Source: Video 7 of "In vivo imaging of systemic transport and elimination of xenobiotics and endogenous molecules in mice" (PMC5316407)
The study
The authors use two-photon microscopy in living, anaesthetised mice to follow injected fluorescent compounds through intact liver, kidney and intestine.

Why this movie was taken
It is the kidney recording of CLF (cholyl-lysyl-fluorescein), a fluorescent bile acid derivative, given by tail vein injection. The exposed left kidney of an mT/mG mouse is imaged at the level of the convoluted tubules. Red is membrane-targeted tomato, carried by all cells; green is CLF; blue marks nuclei, presumably Hoechst (not stated for this movie). The paper says this approach shows glomeruli, Bowman's space, tubules and capillaries. Single panel, 483 frames about 1 s apart, printed clock 0.00 to 8.04 min; the exact injection time is not stated. Scale bar 50 µm.

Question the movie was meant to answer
Where in the kidney tissue does the injected compound appear, when, and how does its signal change over time in each compartment?

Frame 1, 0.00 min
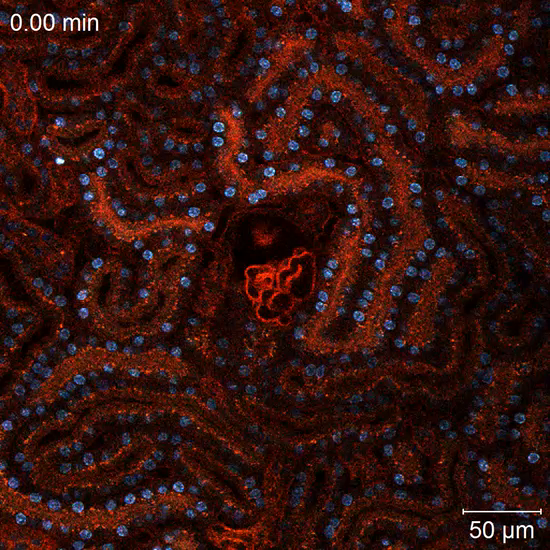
This is the living outer cortex of the kidney, where blood is filtered and the filtrate is then processed. Near the centre lies a glomerulus, its capillary loops sharply outlined by membrane tomato. The dark space around the tuft is Bowman's space, which collects filtrate and passes it into the proximal tubule. Around it wind convoluted tubules. Many have a broad tomato-rich band along their axis flanked by rows of round nuclei, which fits proximal tubules: the band is probably the folded membrane of facing brush borders, nearly closing the lumen. Others show an open, dark lumen; some of these may be distal segments, but shape alone cannot settle it. Peritubular capillaries run in the narrow dark gaps between tubules.

The experiment asks how this system handles CLF. Dye in plasma should reach glomerular and peritubular capillaries first. The unbound fraction can then be filtered, while albumin binding would hold some back. Tubule cells could also take it up from the blood or bind it at the lumen. Natural bile acids are reclaimed through apical ASBT, but CLF is reported to be carried by OATPs and MRP2, not by ASBT (PMC11579514), so that route is not expected here.

At present no CLF stands out in capillaries, Bowman's space or lumens, so the tissue appears to be at baseline, before detectable dye arrives.

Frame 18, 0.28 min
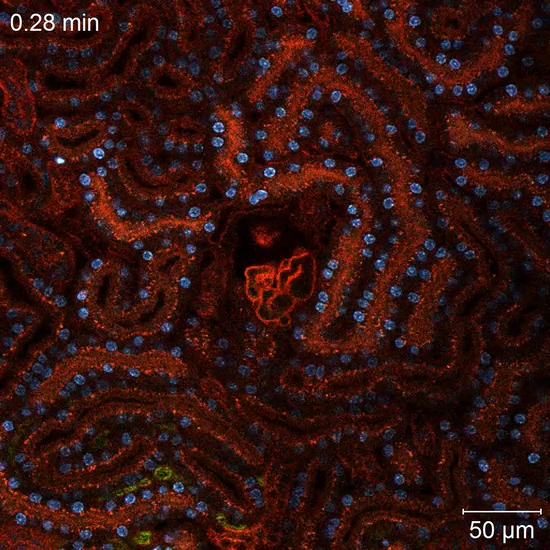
CLF has just reached the kidney in the blood. Through 0.23 min the vessels still looked dye-free, but by 0.28 min CLF marks a few small vessel profiles squeezed between the tubules at the lower left, and a faint signal fills several capillary loops of the central glomerulus. This fits the leading edge of the injected bolus on its first pass.

Blood normally crosses a glomerulus before entering peritubular capillaries, so the brighter intertubular vessels are probably supplied by other glomeruli outside this plane, along paths that fill slightly earlier. Line-by-line scanning may exaggerate the lead of the lower field, because those lines are recorded later in each roughly 1 s frame.

Bowman's space and the open tubule lumens remain dark, and the tubule cells show no clear gain. CLF is therefore detectably confined to plasma so far; filtration or uptake may have begun below detection.

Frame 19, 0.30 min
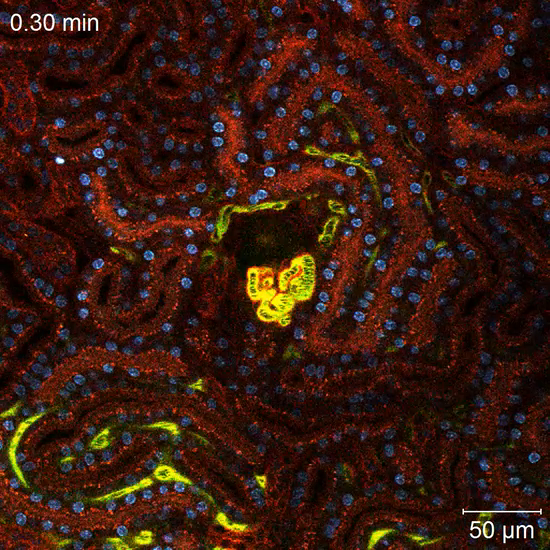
The bolus front has swept through the central glomerulus: in about one second, its capillary loops go from a trace of CLF to brightly filled with labelled plasma. Dark bars and gaps inside the loops are probably red blood cells, which exclude the dye and are smeared by scanning as they flow past. The strong overlap with tomato is probably spill-over or dense superposition, so it is not evidence that CLF has entered the capillary walls.

Peritubular capillaries hugging Bowman's capsule and winding between nearby tubules now carry CLF too, and the early lower-left vessels have brightened and lengthened. Much of the upper-left and far-right cortex is still unfilled, so perfusion arrives patch by patch, as expected if separate arterioles deliver blood along paths of different length.

Bowman's space shows at most a faint haze, which could be glow from the tuft. Tubule lumens and cells show no clear gain, so CLF remains essentially vascular.

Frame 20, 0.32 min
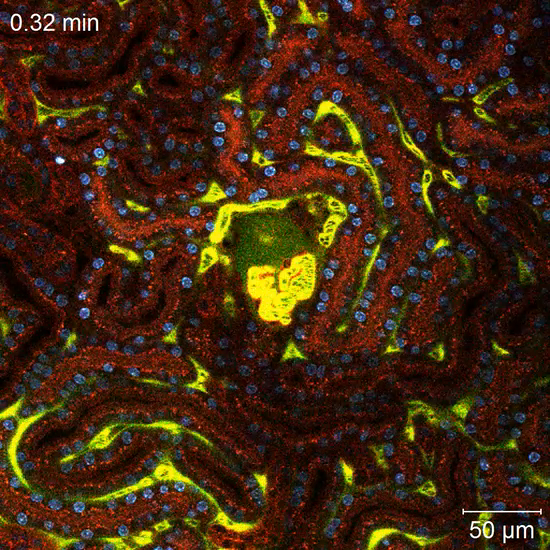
The glomerulus is now visibly filtering CLF. Within one to two seconds of the tuft filling, the dye spreads through Bowman's space as an even haze that ends at the capsule. This supports real filtrate rather than glow from the tuft, which should fade with distance; a small brighter patch inside it is probably a capillary loop just out of focus. A small solute can cross the fenestrated endothelium, basement membrane and podocyte slits almost at once, so the trace seen at 0.30 min may have been the first filtrate. Filtrate is much dimmer than plasma, which fits albumin holding back part of the CLF, but the space may still be filling and the plasma signal is near saturation.

Peritubular capillaries now carry CLF in every part of the field, including the upper-left and far-right cortex, so the patchiness was a delay in arrival, not absent flow. Many stretches are still unfilled, most of all in the upper left. Tubule lumens stay dark, except for a bare trace in one small profile at the far left, and tubule cells show no clear gain.

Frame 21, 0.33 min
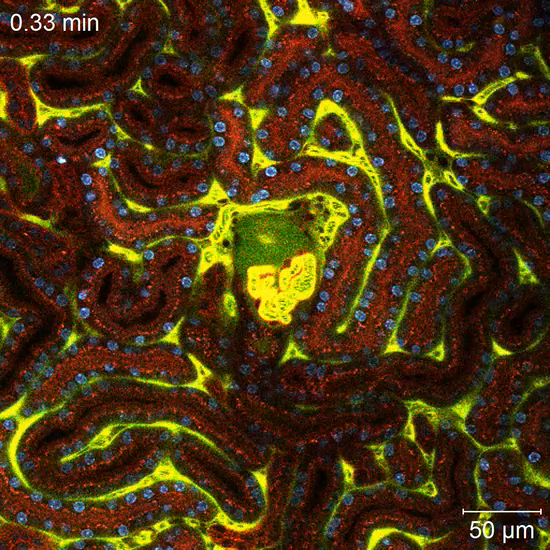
CLF is now spreading through the whole peritubular network and probably starting to leave it. In about one second, separate vessel segments join into a mesh that outlines many tubules; gaps remain, mainly in the upper left. Some of the gain is plasma reaching slower or thinner branches.

Beside the glomerulus and at a capillary junction to its upper right, however, a dimmer signal also fills the gaps between vessels, around rounded dark bodies that may be interstitial cells. This fits CLF leaking through the fenestrated peritubular endothelium into the interstitium, though capillaries just out of focus could look similar.

Bowman's space brightens by nearly half but stays below plasma, so filtrate is still building up. In a small profile at the far left, the trace of CLF along its axis doubles while the cells around it stay dark. This is probably the first filtrate to reach a tubule lumen in this plane, delivered by a neighbouring glomerulus that filled slightly earlier. The other open lumens remain dark. CLF now lies along the basal side of many tubule cells, without clear uptake.

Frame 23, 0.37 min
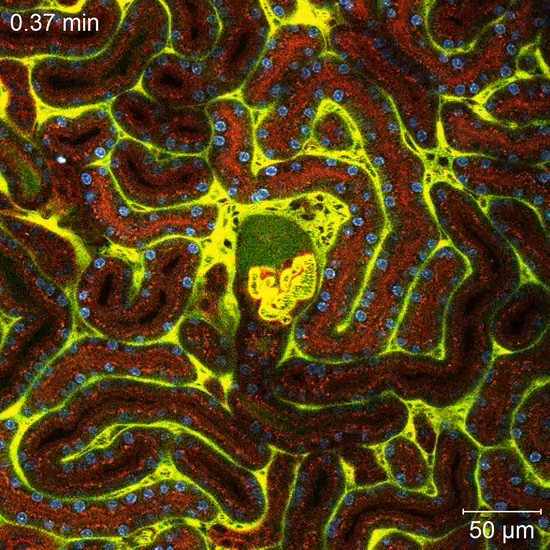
CLF is now clearly leaving the peritubular capillaries and spreading through the interstitium. Over about two seconds, thin seams of dye link the brighter vessels and surround almost every tubule. Beside the glomerulus, the space between vessels has brightened around dark, cell-like bodies, which supports leakage through the fenestrated endothelium, although some late-filling capillaries may contribute.

Meanwhile, the glomerular loops are losing CLF: their tomato-marked walls and dark interior streaks, probably red cells, stand out again. The peak of the bolus has probably passed. Bowman's space also dims slightly, as expected if filtrate drains while input falls, though a small focus shift could contribute.

The CLF in the small far-left tubule has nearly doubled again into a bright, elongated core, so filtrate now fills that lumen. Weaker axial signal appears in the bent tubule below it and in the one curving below the glomerulus. Most other lumens stay dark, and tubule cells show no clear uptake.

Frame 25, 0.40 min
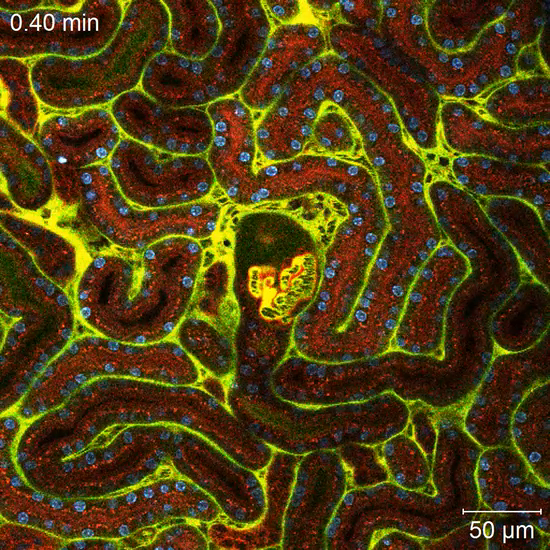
The bolus has passed the glomerulus, and its filtrate is now moving down the nephron. Over about two seconds, the capillary loops lose more CLF, so their tomato-marked walls and dark blood-cell profiles stand out. The haze in Bowman's space drops to between a third and a half of its peak, as expected if fresh, more dilute filtrate flushes it out. Its central patch persists, supporting an out-of-focus capillary loop.

Meanwhile, CLF strengthens along the axis of an upper-left tubule, the bent tubule at the far left and the one curving below the glomerulus. Filtrate has probably reached these early proximal segments, although we cannot trace which glomerulus feeds each one. The small far-left profile that filled first peaks at about 0.37 min and is already starting to fade. Most other lumens remain dark, probably because they lie further downstream.

Peritubular vessels also begin to clear, some showing darker interiors edged by CLF, while the interstitium around the cell-like bodies stays bright. Dye that leaked out therefore lingers longer than dye in flowing plasma. Tubule cells still show no clear uptake.

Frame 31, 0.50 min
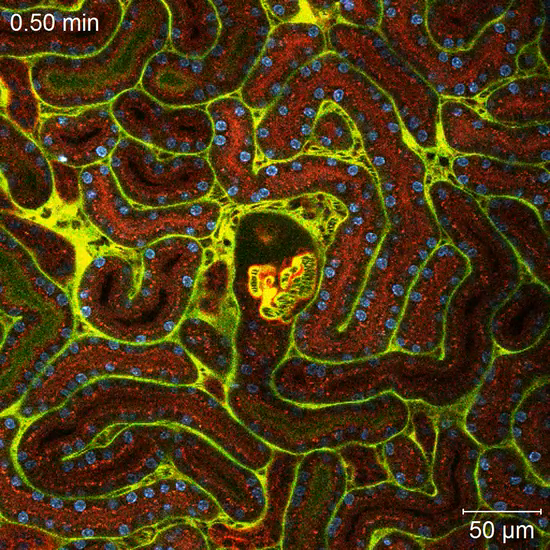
CLF-labelled filtrate is travelling along the proximal tubules as a pulse. Over these six seconds, an upper-left profile whose lumen was dark gains a distinct CLF core. Its neighbour and the bent tubule at the far left peak at about 0.45–0.48 min and are just past their maximum, while a lumen at the bottom edge is still at its brightest. The small far-left profile that filled early has lost most of its dye, as expected once the labelled filtrate moves on.

In the tubule curving below the glomerulus, CLF spreads along the axis, away from the bend. This tubule appears to continue from the lower end of Bowman's capsule, so it may drain this glomerulus, though the junction is not clear in this plane. Bowman's space keeps a faint haze, about a quarter of its peak, so weaker labelled filtrate is probably still entering.

The interstitium clears slowly: seams between tubules thin slightly, but the wider pockets stay bright. Many open lumens remain dark, probably because they are further downstream. Tubule cells show no clear uptake.

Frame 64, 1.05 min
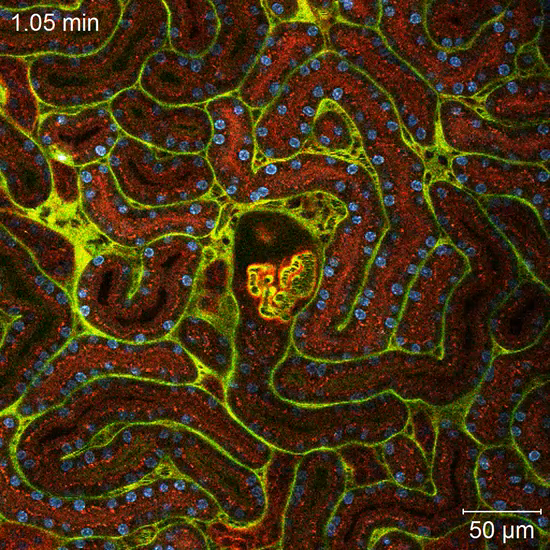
The first CLF pulse is washing out of the early tubules and moving downstream. Over about 33 seconds, the upper-left and far-left lumens that carried dye at 0.50 min clear, and the axis of the tubule below the glomerulus fades. A neighbouring pair of profiles, dark at 0.50 min, gains CLF at about 0.60 min, is clearest at 0.65–0.75 min, then fades. The timing fits a later stretch of nephron, although continuity is not visible there. In the long tubule right of the glomerulus the movement can be followed directly: a faint axial signal enters its lower limb at about 0.8 min and its front advances some 60 µm by 1.05 min, roughly 5 µm per second. Parts of the lower-left tubules gain a similar, more dispersed signal.

The cells lining the cleared segments keep no obvious CLF, so most of the dye probably flowed onward; modest uptake could still be below detection. Glomerular plasma stays labelled and Bowman's space keeps a weak haze that falls in step with it, so filtration probably continues at low dye concentration.

The interstitium dims slowly, with the wide pockets lagging, probably as CLF diffuses back into capillaries. Several open lumens have still received no visible dye.

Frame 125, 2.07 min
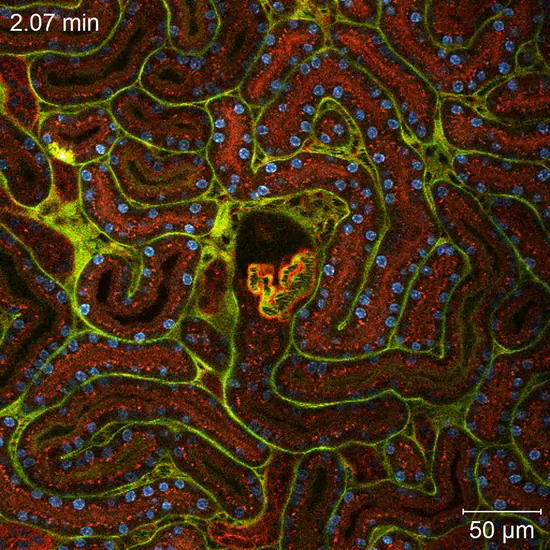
CLF filtrate is reaching later stretches of tubule, and some of it now seems to be held at the apical side of the cells. In the curved segment just above and left of the glomerulus, signal appears by 1.22 min, strengthens by 1.38 min, and then stays. It lies mainly in bands flanking a still-dark lumen, where a simple passing plug of dye should be brightest in the centre. This fits CLF binding at the apical surface or entering apical cytoplasm, although acidic luminal fluid could also dim fluorescein. ASBT is an unlikely route, because CLF is reported not to be its substrate; in other work a labelled bile acid lined tubule lumens even with ASBT blocked (PMC11579514).

In the long tubule right of the glomerulus, the CLF front keeps advancing round the bend and up the far limb, about 120 µm in this minute. It leaves similar bands behind it. At roughly 2 µm per second it now moves more slowly than in the lower limb, as expected if walls hold back part of the dye, or if tubular flow is slow.

The coiled open tubule left of the glomerulus stays dark, so it is further downstream or handles CLF differently. Meanwhile the glomerular loops and wide interstitial pockets dim slowly, consistent with falling plasma CLF and continued washout.

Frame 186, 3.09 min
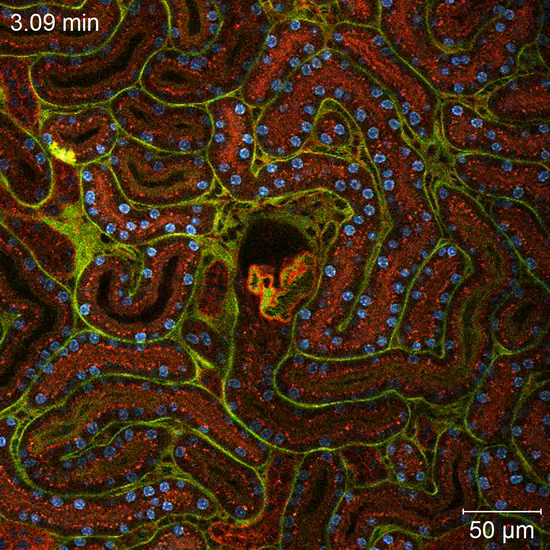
The kidney is now in slow clearance: CLF keeps leaving the blood and interstitium, while certain tubule segments go on gaining or holding it. Over this minute the wide pockets left of the glomerulus and the seams between tubules dim gradually, without a second wave. The labelled vessel at the upper left of the glomerulus also fades, so dark profiles, probably blood cells or vessel-wall cells, stand out. Bowman's space keeps only a trace, so ongoing filtration adds little visible dye.

By contrast, CLF is still arriving in other tubules. The lower-left loop brightens steadily along its axis, a gain that began before 2.07 min and is too gradual to be only a change of plane. The open profile at the far right, dark until about 2 min, gains a weak signal by 2.5 min and then stops gaining. In the long right-hand tubule the front reaches the upper end of the visible limb at about 2.4 min.

The curved segment above and left of the glomerulus keeps most of its apical signal as plasma CLF falls. This favours binding or cell uptake over a passing pulse, though it cannot separate the two. The coiled open tubule still shows no CLF, so these segments clearly differ in delivery or handling.

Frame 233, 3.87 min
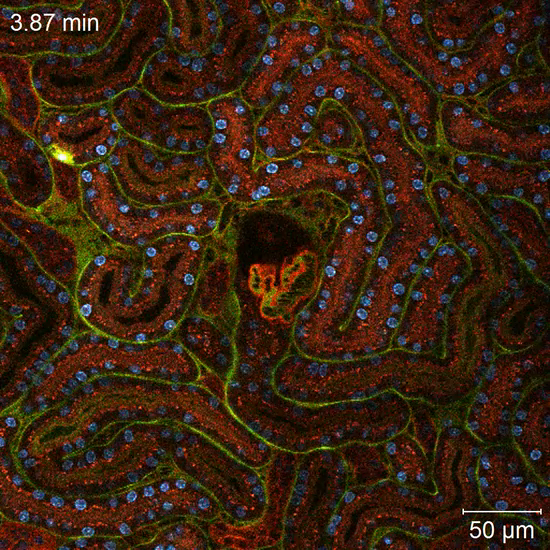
CLF clearance continues, while some tubules still hold dye at their apical side. The interstitial pockets left of the glomerulus and the seams between tubules look dimmer, and the vessel region above the tuft loses contrast. Part of this is a focus shift near 3.40 min, which replaces nuclei and reshapes lumens, so the drop should not be read as a sudden acceleration of clearance.

The curved segment above and left of the glomerulus keeps its bands in the new plane, slightly fainter than before. In the lower-left loop, a dark lumen now separates two CLF bands, so its dye too lies along the apical surfaces rather than filling the lumen or the cytoplasm. Apical surface binding or shallow uptake both still fit.

Bowman's space stays nearly dark apart from a faint tomato patch, supporting a capillary loop close to focus rather than new filtrate. The coiled tubule remains without visible CLF; its narrower, interrupted lumen probably reflects the changed plane, not contraction.

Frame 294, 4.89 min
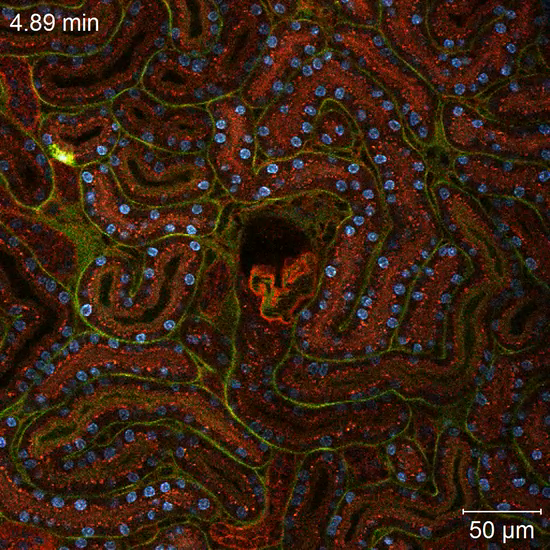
CLF now seems to be reaching the coiled tubule left of the glomerulus, the segment I had called dye-free. From about 4.4 min a faint signal builds along the cell surfaces facing its lumen, while the lumen itself stays dark. This resembles the apical bands that formed earlier in the curved segment above it, so the coil is probably a later stretch of nephron with similar handling, receiving dilute filtrate late. The gain is weak. A small focus shift near the end opens several lumens, but the signal starts before it, so a change of plane is unlikely to be the whole cause.

Bands also persist in the curved segment, the long right-hand tubule and the lower-left loop, while the glomerular loops and interstitial pockets keep dimming slowly. Apical retention is therefore outlasting the fall in plasma CLF, but brush-border binding and uptake into the cells remain unresolved. Bowman's space stays nearly dark.

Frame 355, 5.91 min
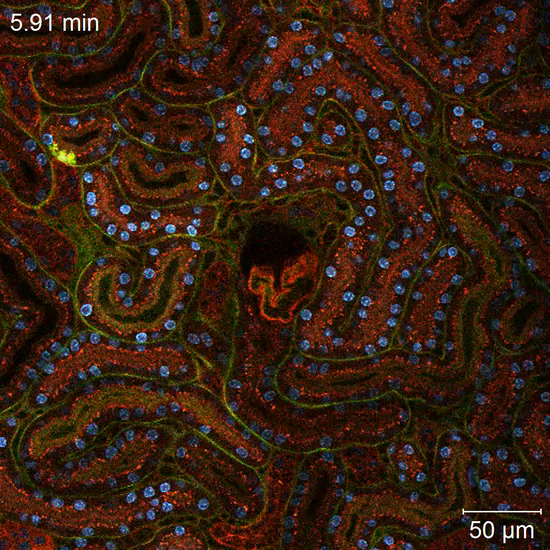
The coiled tubule left of the glomerulus is now clearly accumulating CLF, which confirms the weak gain I reported at 4.89 min. Over this minute, the apical bands on both sides of its lumen strengthen gradually and become continuous around the bend. The lumen also takes on a faint haze, whereas the lumen of the curved segment above stays nearly black. This fits the coil lying further downstream and still receiving dilute CLF, perhaps concentrated as upstream cells reabsorb water. A tubule near the lower right edge shows a similar, weaker gain.

Plasma and interstitial CLF keep falling, as the glomerular loops and the pocket beside the coil dim. Basal dye is therefore declining while apical signal rises, which favours supply from the lumen over direct uptake from the neighbouring blood. It does not prove that all of this dye was filtered: CLF is reported to be an OATP and MRP2 substrate (PMC11579514), so cells upstream could also secrete it. The bands leave the nuclear and basal zones without obvious signal, so surface binding and shallow apical uptake still cannot be separated.

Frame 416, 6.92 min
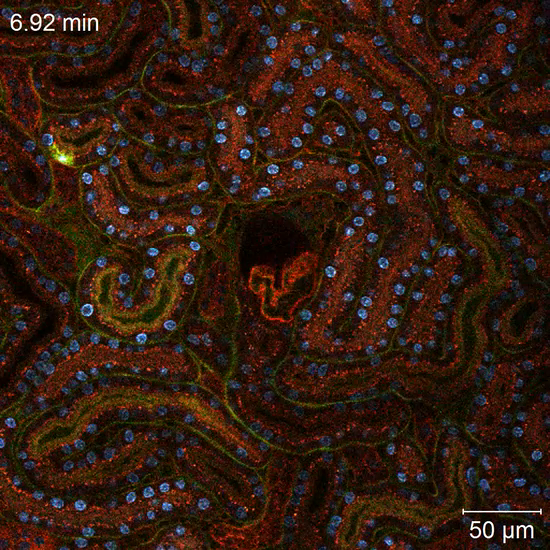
CLF is still building up at the apical side of the later tubule segments while the blood and interstitium supply less of it. In the coil left of the glomerulus, the bands gain gradually along the whole bend and by 6.92 min are among the strongest tubular signals. Its lumen keeps only a faint haze, so dye is held at the cell surface, or just beneath it, more than in the fluid. The lower-right tubule gains slightly. In the upper left, an open tubule with a small bright body at its base begins to show thin apical bands too.

The curved segment above the coil does not gain; its bands have faded slowly since about 1.6 min. Upstream filtrate probably now carries little CLF, so loss exceeds new binding or uptake. The long right-hand tubule holds its bands without a clear change.

Glomerular loops lose more of their plasma signal, and the pocket beside the coil and the tissue around Bowman's capsule dim, although a focus shift near 6.06 min accounts for part of that drop. The divergence again favours supply from the lumen, by filtration or by secretion upstream. The basal cytoplasm shows no clear CLF gain, so transport across the cells back to blood remains undetected.

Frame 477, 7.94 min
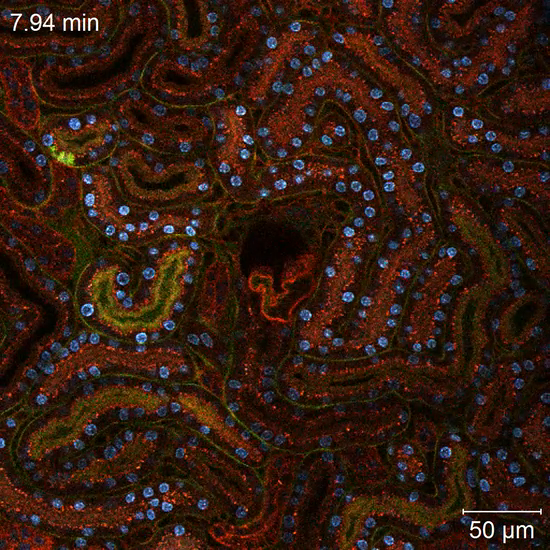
The coil left of the glomerulus is still collecting CLF at its apical side, so its cells have not reached balance even near the end of the recording. Over this minute its bands strengthen gradually along the whole bend, while the lumen keeps a dimmer haze. A second open tubule now does the same: in the upper left, beside the small bright body, thin CLF bands grow on both sides of the lumen. Late apical accumulation is therefore not peculiar to the coil. The curved segment above the coil hardly changes and the interstitial pocket beside the coil is level at a low value, so supply from the lumen still fits best.

The coil's bands end sharply at a row of tomato-rich puncta, probably endosomes or lysosomes, between the apical zone and the nuclei. The puncta gain no obvious CLF, which leans toward retention at the apical surface over endocytic delivery, although acidic vesicles would quench fluorescein and transporter uptake remains possible.

The lower-left loop and long right-hand tubule look broader and more filled, but lumens and nuclei change with a focus shift, so I would not call that cell entry. Bowman's space stays dark, and no transfer back to blood is detectable.

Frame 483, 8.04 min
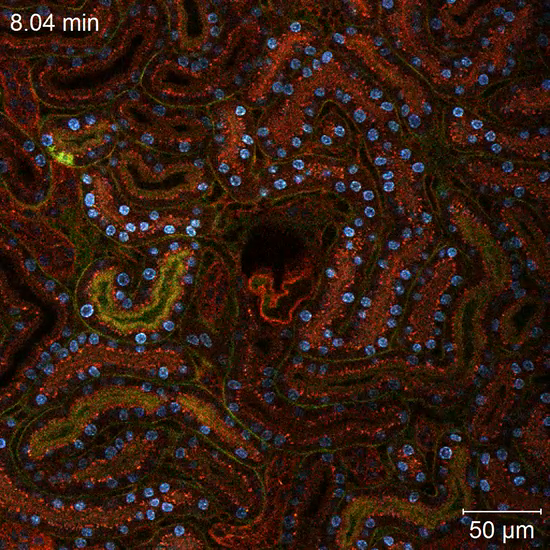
The kidney does not visibly change over these last six seconds. Apical retention and clearance from blood are slow, taking minutes, whereas the first bolus crossed the glomerulus in seconds. Slight brightness differences in the tubules are no larger than the flicker between neighbouring frames.

The recording therefore ends with CLF still unevenly distributed. Glomerular loops and interstitial pockets keep only a trace, and Bowman's space is dark. The strongest tubular signal is in the apical bands of the coil left of the glomerulus, followed by the upper-left tubule beside the small bright body, with weaker bands in the lower-left, lower-right and long right-hand tubules. The coil's lumen still holds a dimmer CLF haze, so its cells probably remain in contact with labelled filtrate.

Together, the movie supports filtration, downstream flow and late apical retention in certain segments. It does not separate surface binding from uptake into the cells, or filtered dye from dye secreted upstream, nor does it show CLF returning to blood across the cells.

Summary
The renal cortex handles CLF in two phases: rapid delivery and filtration, then slow clearance with retention in some tubules. Tissue is at baseline until about 0.28 min, when labelled plasma arrives. It fills the glomerular tuft by 0.30 min and the peritubular network between 0.30 and 0.37 min. Filtrate hazes Bowman's space from about 0.32 min, peaks at 0.33–0.35 min and falls to about a quarter of peak by 0.50 min. From then to about 3 min the remaining haze declines in step with glomerular plasma, which fits continued filtration of weakly labelled plasma. Meanwhile CLF leaks into the interstitium, outlining almost every tubule by 0.37 min. A filtrate pulse appears in early tubule lumens at about 0.33–0.50 min and largely clears by 1.05 min. Most connections are out of plane, but in the long tubule right of the glomerulus the CLF front can be followed for about 190 µm between 0.8 and 2.4 min.

From about 1.2 min, CLF gathers along the apical side of certain segments. The curved segment peaks near 1.6 min and then fades slowly. The coil beside the glomerulus gains from about 4.4 min and keeps gaining until nearly the end; an upper-left tubule follows from about 6.9 min. Plasma and interstitial dye fall meanwhile, which favours supply from the lumen, whether filtered or secreted upstream. Surface binding and apical uptake remain unresolved, and no return to blood is visible.

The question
The movie answers this partly: clearly for where and when CLF appears, less so for its handling by tubule cells. Plasma is labelled first and Bowman's space within seconds (0.33 min). The interstitium follows, with seams and wide pockets still bright at 1.05 min and only traces left at 8.04 min. Glomerular plasma also declines; at 1.05 min Bowman's space keeps about a fifth of its peak. Early lumens carry a transient pulse around 0.50 min. Apical bands are weak in the coil at 4.89 min and strong at 8.04 min. Saturated plasma at the peak, tomato overlap and focus shifts, especially near 3.40 and 6.06 min, limit comparison of amounts. Injection time is unknown, so delays after injection cannot be given.

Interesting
1. The CLF front in the long right-hand tubule is slow and slows further, from about 5 µm per second in its lower limb (1.05 min) to under 2 in the far limb (2.07 min), leaving apical bands behind it. Dye held at the walls could delay the front, or this nephron may flow slowly. The movement is clear; the cause is a guess. Test by co-injecting a filtered tracer that does not bind and comparing fronts. In the study's dextran movie, filtered dextran fills some downstream lumens as solid cores rather than bands.

2. Neighbouring tubules differ strongly. The coil retains CLF, while the tubules immediately right of the glomerulus, with broad tomato-rich brush-border bands, show little at 8.04 min. This could reflect segment identity, transporter or surface-coat differences, or different parent nephrons. ASBT is an unlikely cause, since CLF is reported not to be its substrate, and luminal lining by another labelled bile acid occurs in proximal and distal tubules even with ASBT blocked (PMC11579514). Test with segment markers, three-dimensional tracing and OATP or MRP inhibition.

3. A small body beside an upper-left tubule is bright in all channels before dye arrives. Strong CLF-channel signal then spreads around it until about 1.4–2.5 min and later shrinks by more than half, though it is still bright at 8.04 min. It could be a phagocyte or a dying, permeable cell; the signal before dye suggests autofluorescence or strong nuclear-dye spill-over. Identity is unknown. Test with macrophage and viability markers plus spectral imaging.

